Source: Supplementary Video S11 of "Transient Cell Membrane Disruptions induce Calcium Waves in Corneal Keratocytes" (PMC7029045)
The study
The authors use a laser to make a small, transient tear in the plasma membrane of single corneal stromal cells (keratocytes), in culture or in tissue, and record calcium in those cells and their neighbours under different media and drugs.

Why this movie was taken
It tests the role of extracellular calcium in tissue. It shows keratocytes inside an ex vivo human corneal rim, bathed in calcium-free medium (K-SFM); a companion movie uses the same medium plus 1 mM calcium. Green is the calcium dye Cal-520-AM (brighter when calcium rises). An 820 nm laser at full power hits a circular region 9 µm across on one cell, repeated after every 3 scans. The red arrow points to this targeted cell; the white circle marks another cell the authors chose for a distance measurement. Single panel, 20x objective, one optical section of about 1.8 µm, 50 scans at 1 per second. No clock or scale bar is visible. The strip at the left edge is not explained.

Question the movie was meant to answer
Without calcium in the medium, does the calcium signal change in the targeted cell or in other cells, and if so when and how far away?

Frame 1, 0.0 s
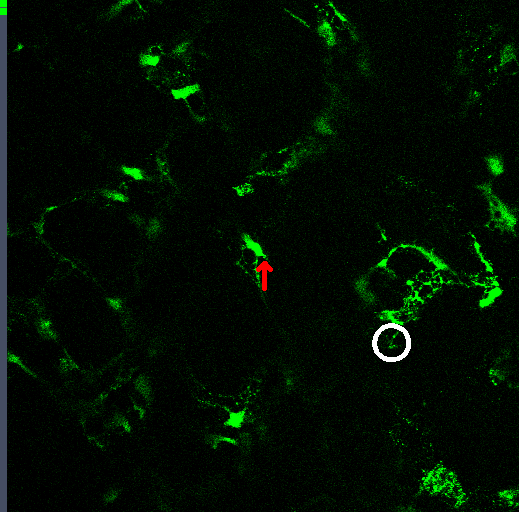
Keratocytes are the resident cells of the corneal stroma. They lie flattened between collagen lamellae and reach toward one another with thin processes, which in other work carry gap junctions. At rest, pumps hold cytosolic calcium near 100 nM, far below normal extracellular levels, while the endoplasmic reticulum keeps its own store. A membrane tear would normally let calcium pour in and trigger resealing. In calcium-free medium that inward gradient is largely removed, although the stroma may retain some calcium. Any rise would therefore point toward stored calcium, released by the damage itself or through messengers such as ATP acting on receptors, or IP3 passing through junctions. Cytosol and dye could also leak out through the tear.

This first scan most likely shows the resting state, since the laser fires after every third scan. The targeted cell has a bright, compact body with a dimmer meshwork and a fine process beside it, while the circled cell shows only faint threads. Cal-520 signal varies widely between cells, but dye loading and the portion of each cell caught in this thin section could explain that as well as calcium. The granular and netlike patterns suggest that some dye sits in organelles or surrounds vacuoles. Each cell must therefore be compared with its own baseline.

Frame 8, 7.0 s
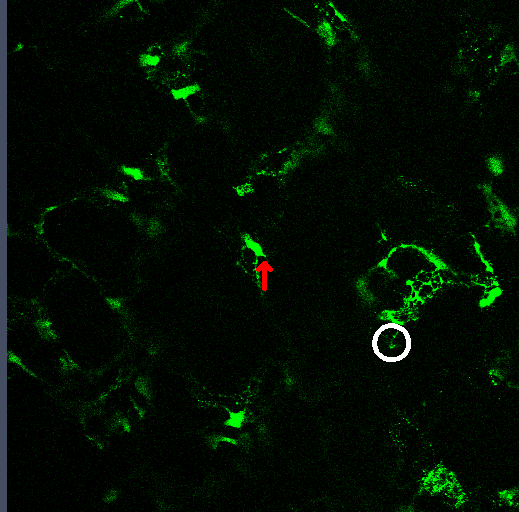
The targeted keratocyte shows no calcium response over these seven seconds. Its body and meshwork stay within scan noise of their starting Cal-520 level, and the circled cell is equally flat.

The tissue around it is not fully at rest. The two cells beyond the networked cell, on the side away from the target, lose about 15 to 23% of their signal, and the networked cell's far arm loses about 15%. Cells elsewhere hold steady, so general bleaching is unlikely; these cells are probably recovering from an earlier calcium rise, although a small local focus shift is possible. At 7 s the networked cell's vacuolar meshwork steps up by about 8%, perhaps the start of a rise of its own.

Brief edge marks at 0, 3 and 6 s match the three-scan laser schedule. If they record pulses, these have not visibly breached the target. The silence cannot be credited to the missing calcium, because the target in the companion movie with 1 mM calcium is also nearly flat over these scans. The body has not dimmed either, which argues against a large, lasting hole that leaks dye.

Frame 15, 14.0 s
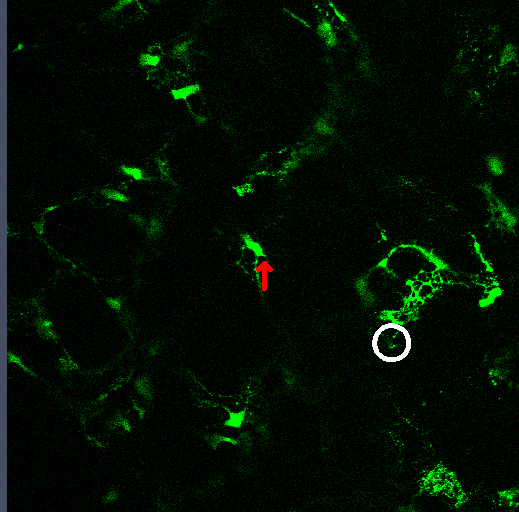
The networked keratocyte raises its calcium while the targeted cell still holds steady. Its vacuolar meshwork climbs step by step to about 25% above its starting Cal-520 signal by 14 s, and the lobe beside the circle gains about 10%. The strands keep their pattern and the vacuoles stay dark, so cytosolic calcium fits better than drift. The rise begins on the side of this cell farthest from the target, and the facing flank is unchanged. A messenger leaving the target should reach the near side first, so this looks more like a wave already travelling through the tissue. The cells beyond it keep dimming, as if such a wave had passed them.

The targeted body, its fine process and the circled cell stay at baseline. Edge marks at 9 and 12 s continue the three-scan rhythm, but they do not prove that the membrane tore. The target in the companion movie with calcium also lacks a clear response by now, so failed or insufficient damage explains the silence better than a lack of outside calcium.

The meshwork changes mostly in the scan after each mark and little in between. Scanning probably pauses for the laser, so real elapsed time is probably longer than the scan count suggests.

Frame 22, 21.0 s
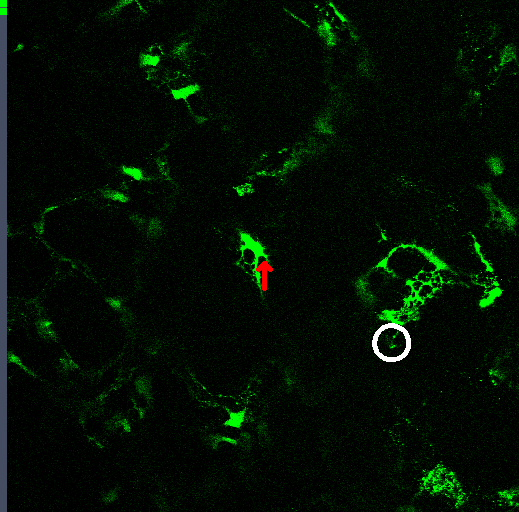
The targeted keratocyte now raises its calcium even though its bath contains none. Its Cal-520 signal takes a small first step of about 9% at 16 s, directly after the edge mark at 15 s, then jumps at 19 s and by 21 s is almost 60% above its starting level. The rise spreads from the body into the strands around its vacuoles and the fine process. The vacuoles keep their positions and stay dark, which suggests that the dye reports the cytosol between them.

The companion movie with calcium and two further tissue movies also show their target's first clear jump at this same scan. That timing ties the rise to the laser and suggests that effective damage began here, rather than that absent calcium delayed it. Calcium probably leaks from the endoplasmic reticulum or damaged organelles, but calcium retained in the stroma could also enter through a tear.

Other cells are active too. The networked cell's meshwork reaches a plateau about 30% above baseline, and the rise moves on into its lobe and begins in its inner lobe. This started before the target's rise, so the target cannot have triggered its onset. A beaded branch of the star-shaped cell also brightens weakly from about 14 to 16 s. The flank facing the target shows little change, and the circled cell none.

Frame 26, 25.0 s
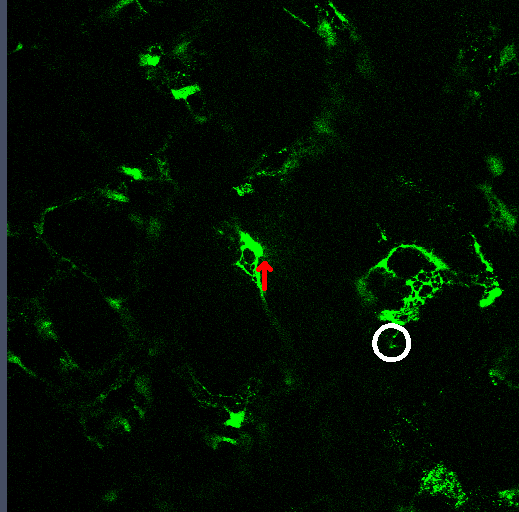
The targeted keratocyte's calcium rise now spreads out of the body and along its arms. The body reaches its maximum, about 70% above its starting Cal-520 signal, at 22 to 24 s. A long, thin process that was almost invisible at 21 s lights up near the body at 22 s and farther out at 25 s, and faint extensions brighten at the opposite end. The process cannot have grown this fast, so it was probably already there and too dim to see. Calcium may be diffusing down it with its bound dye, or ER along the process may be relaying release.

At 25 s the body's small spur nearest the arrow tip disappears, its edge rounds off and the haze around that side strengthens, all just after the mark at 24 s. A pulse may have damaged the cell there and let dye escape, although out-of-focus light could add to the haze.

The networked cell continues its own response. Its lobe and inner lobe are now nearly 50% above baseline, and the flank facing the target begins to rise at 25 s. This order, from the far side toward the target, does not suit a messenger that starts at the target, though one could add to the later part. The star-shaped cell's beaded branch stays weakly raised, and the circled cell remains at baseline.

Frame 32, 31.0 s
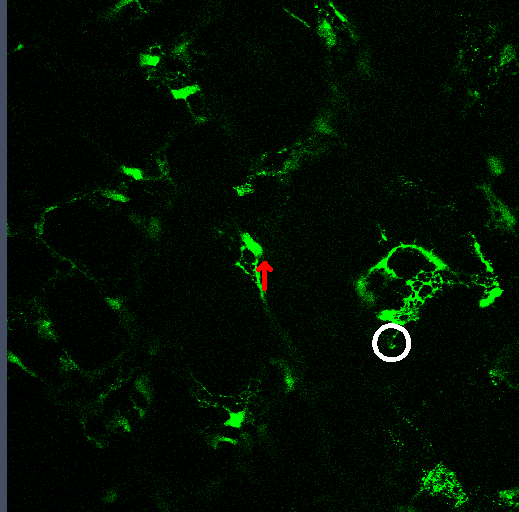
The targeted keratocyte's calcium rise is now receding at its source while signal builds farther away. Its body and vacuolar meshwork dim in steps, most clearly at 28 and 31 s, and the faint extensions opposite the long process fade. Pumps are probably returning calcium to stores or expelling it, with little outside calcium to sustain the rise. Dye leakage or bleaching could also contribute, though the fading haze gives no sign of continuing leakage.

At the far end of the process, a structure that was already faintly visible brightens slightly at 28 to 29 s, then jumps between 29 and 30 s and roughly doubles its starting signal by 31 s. That abrupt rise, brighter than the process leading to it, favours local release there. It comes soon after the front reaches this end, so the structure may be the process's own ending or a contacted neighbour.

The networked cell's wave moves on toward the target's side. Its lobe and inner lobe are near their peaks, its meshwork starts to recover, and the flank facing the target is now over 60% above baseline. Because this sequence began on the far side before the target rose, the flank's rise need not be a reply to the target. ATP from the damaged cell could still strengthen it. The circled cell shows no clear response.

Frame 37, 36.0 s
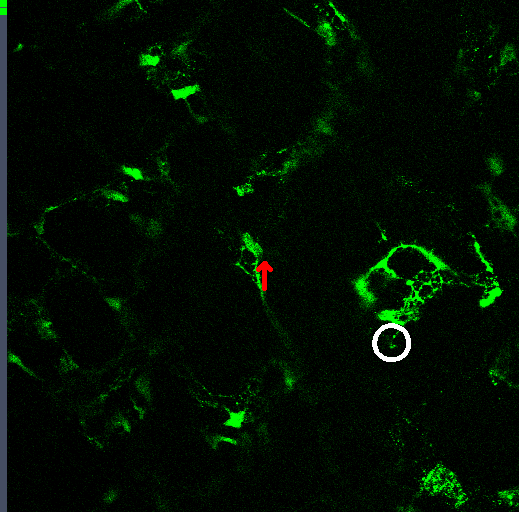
The networked keratocyte's wave now fills the flank facing the target, while the targeted cell quietens. The flank brightens in steps from 31 to 36 s, to over two and a half times its starting Cal-520 signal, and the inner lobe beside it reaches a plateau. Behind the wave, the vacuolar meshwork keeps falling and the lobe beside the circle begins to. Because each region rises and falls in turn while the shape stays put, a calcium wave crossing one cell, or two overlapping ones, explains this better than drift. ER release passed from region to region would carry such a wave without outside calcium. ATP from the target may have added to the flank's strong response, but the order alone does not require it.

The targeted body loses its solid signal, looks mottled by 34 to 36 s and falls below its starting level, even as edge marks at 33 and 36 s suggest continued pulses. Its meshwork and process remain above their own baselines, so the loss is concentrated in the body. Local bleaching by the laser or dye loss could explain that better than calcium clearance alone.

The structure at the process's far end dims slightly, consistent with a passing transient. The star-shaped cell's branch is also fading, and the circled cell shows only flicker.

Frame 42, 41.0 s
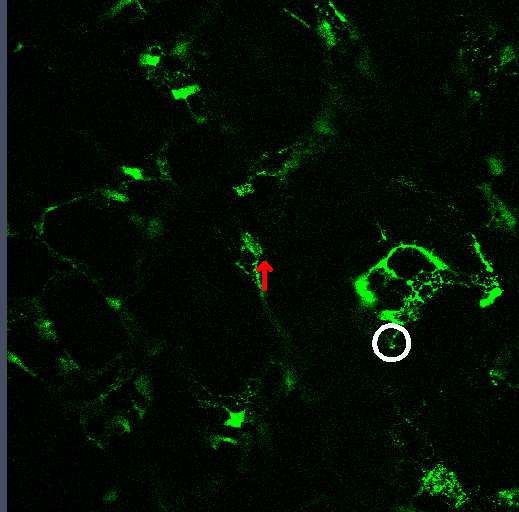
The calcium response now sits mainly on the networked cell's flank, while the wounded keratocyte keeps quietening. The flank climbs to a plateau more than three times its starting Cal-520 signal by 40 to 41 s and becomes more solid. Behind it, the vacuolar meshwork is back at its starting level and the lobe beside the circle is falling from its peak. That is how the trailing side of a wave should look, with pumps refilling stores where release has ended. Opposite behaviour within one field also argues against a general brightness change, although a small tilt in focus could still contribute.

The targeted body breaks into dim grains, more than a quarter below its starting signal. Its process fades near the body and at the far-end structure but holds its raised signal in between. The mark at 39 s brings no new rise. Emptied stores with no outside supply could explain this; so could lost or bleached dye, leaving mainly the fraction held in organelles.

The circled cell's thread brightens modestly at 40 to 41 s, and faint cell material beside it gains signal at the same time. This is probably the start of a response there, just as the flank peaks.

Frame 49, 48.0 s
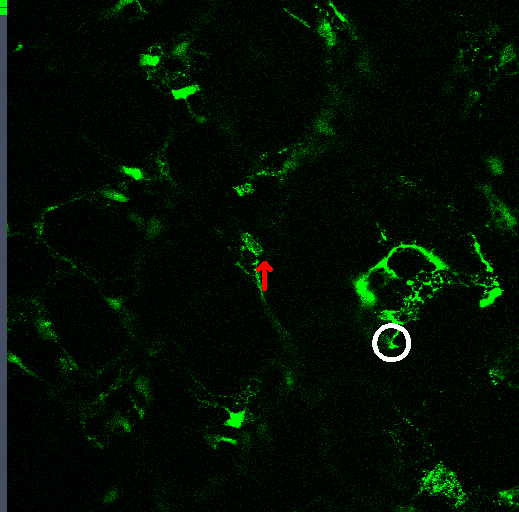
The circled keratocyte now responds clearly, so raised calcium has reached a cell beyond the networked one. Its thread and small foot brighten in two steps, at 43 and 46 s, to about twice their starting Cal-520 signal, forming a solid branch with a faint haze of cell material beside it. The rise then holds through 48 s, so it is not flicker.

The response follows the networked cell's own sequence: meshwork first, then lobe and inner lobe, then flank, and now the circled cell. The thread appears to meet the networked cell's lobe, which was strongly raised until about 35 s and has now returned to its starting level. IP3 or calcium passing through a junction from that cell is therefore plausible, as is ATP acting on receptors; either would probably release stored calcium, since the bath offers little to enter. The target rose over 25 scans earlier and could have contributed ATP, but the order does not single it out as the source. A small local focus shift remains possible.

The networked flank holds most of its raised signal and has only begun to decline. The targeted body stays dim and grainy after the marks at 42 and 45 s, so neighbours remain active after the target has quietened.

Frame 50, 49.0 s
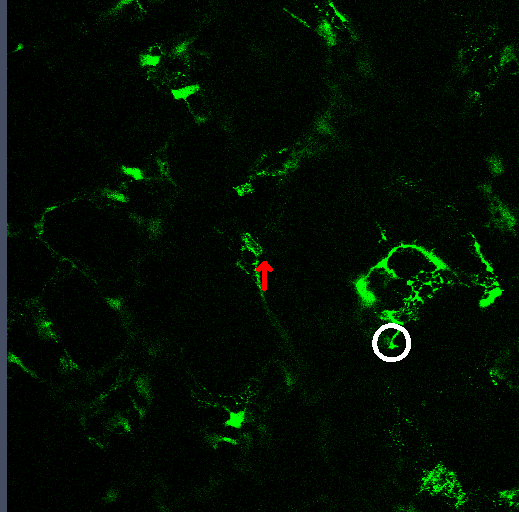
The circled keratocyte holds its raised calcium through this last scan, with no new cell clearly joining. Its branch keeps a steady Cal-520 signal, while the networked cell's flank and inner lobe have slipped about 10% from their peaks and are beginning to recover. The targeted body remains dim and grainy after the mark at 48 s.

Calcium can therefore rise in the targeted cell without calcium in the medium, from 16 s, and in other keratocytes too. Mechanically triggered waves among microglia likewise persisted without outside calcium and depended on stores and released nucleotides (PMC5553643). The order here is not a simple spread outward from the target. The networked cell's far side rose from about 7 s, before the target, and the signal then crossed to its facing flank by 25 to 40 s and appeared in the circled cell from about 40 s. That part may be a wave already under way in the tissue, with ATP from the target perhaps adding to it. The target's own long process and the structure at its end are the clearest sites of spread from the target itself. Most other cells stay near baseline, so the response remains patchy.

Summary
Keratocytes keep cytosolic calcium low and store it in the endoplasmic reticulum, so a damaged cell can raise calcium with little outside. The targeted cell is flat through 15 s, steps up slightly at 16 s and peaks at 22 to 24 s. Its signal runs along a long process from 22 s, and a structure at the far end brightens abruptly at 30 s. The body then fades, ending grainy and about a third below its starting level.

The networked cell follows its own sequence: its far-side meshwork rises from about 7 s, before the target, then its lobe and inner lobe, and its facing flank from about 25 s to a plateau near 40 s. The circled cell rises from about 40 s, clearly by 43 s, and stays raised. Cells beyond the networked cell dim from the first scan, which fits an earlier wave moving toward the target, although focus tilt could contribute.

Store release would explain the target's rise, but calcium retained in the stroma is not excluded. The movie shows neither the tear nor the messenger. Signals step mainly after each edge mark, so scanning probably paused there and real elapsed time is probably longer than the scan count.

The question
Yes: calcium signal changes in the targeted cell and in other cells without calcium in the medium. The target's rise is tied to the laser by its timing, since targets in the companion movie and two other tissue movies also make their first clear jump at 16 s. The flank lies about four targeted-body lengths away and the circled cell about six, but no scale bar gives micrometres.

Whether the damaged cell caused the responses in other cells is less certain. The networked cell began first, on its side away from the target, and the circled cell follows that cell's sequence. ATP or junctional signals from the target may have added to the flank and circled responses. One movie per medium cannot show what external calcium adds; repeats and longer baselines before the laser are needed.

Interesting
1. The nearest visible cell fragment, about two body lengths from the target, stays flat while the farther networked cell responds. This fits a networked cell that was already active, but receptors or junctional partners may also differ, or the fragment's responsive part may lie out of plane. The pattern is clear, the cause uncertain. Apyrase, P2 receptor blockers or junction blockers, with a no-laser control, would test this.

2. The networked cell's meshwork, lobe, inner lobe and flank rise in turn, and the meshwork and lobe have returned to their starting levels by the end. A calcium wave crossing the cell is the best reading; overlapping cells or focus tilt are less likely. Confidence in the order is high and in its cause moderate. Membrane labelling, volume imaging and a ratiometric dye would separate these.

3. The targeted body ends below its starting signal, while its meshwork and long process stay above their own baselines. Laser bleaching or dye loss may be local to the body, while the process still holds calcium. Confidence in the contrast is high, in the cause low. A calcium-insensitive co-dye, propidium iodide and an ER calcium sensor would test it.

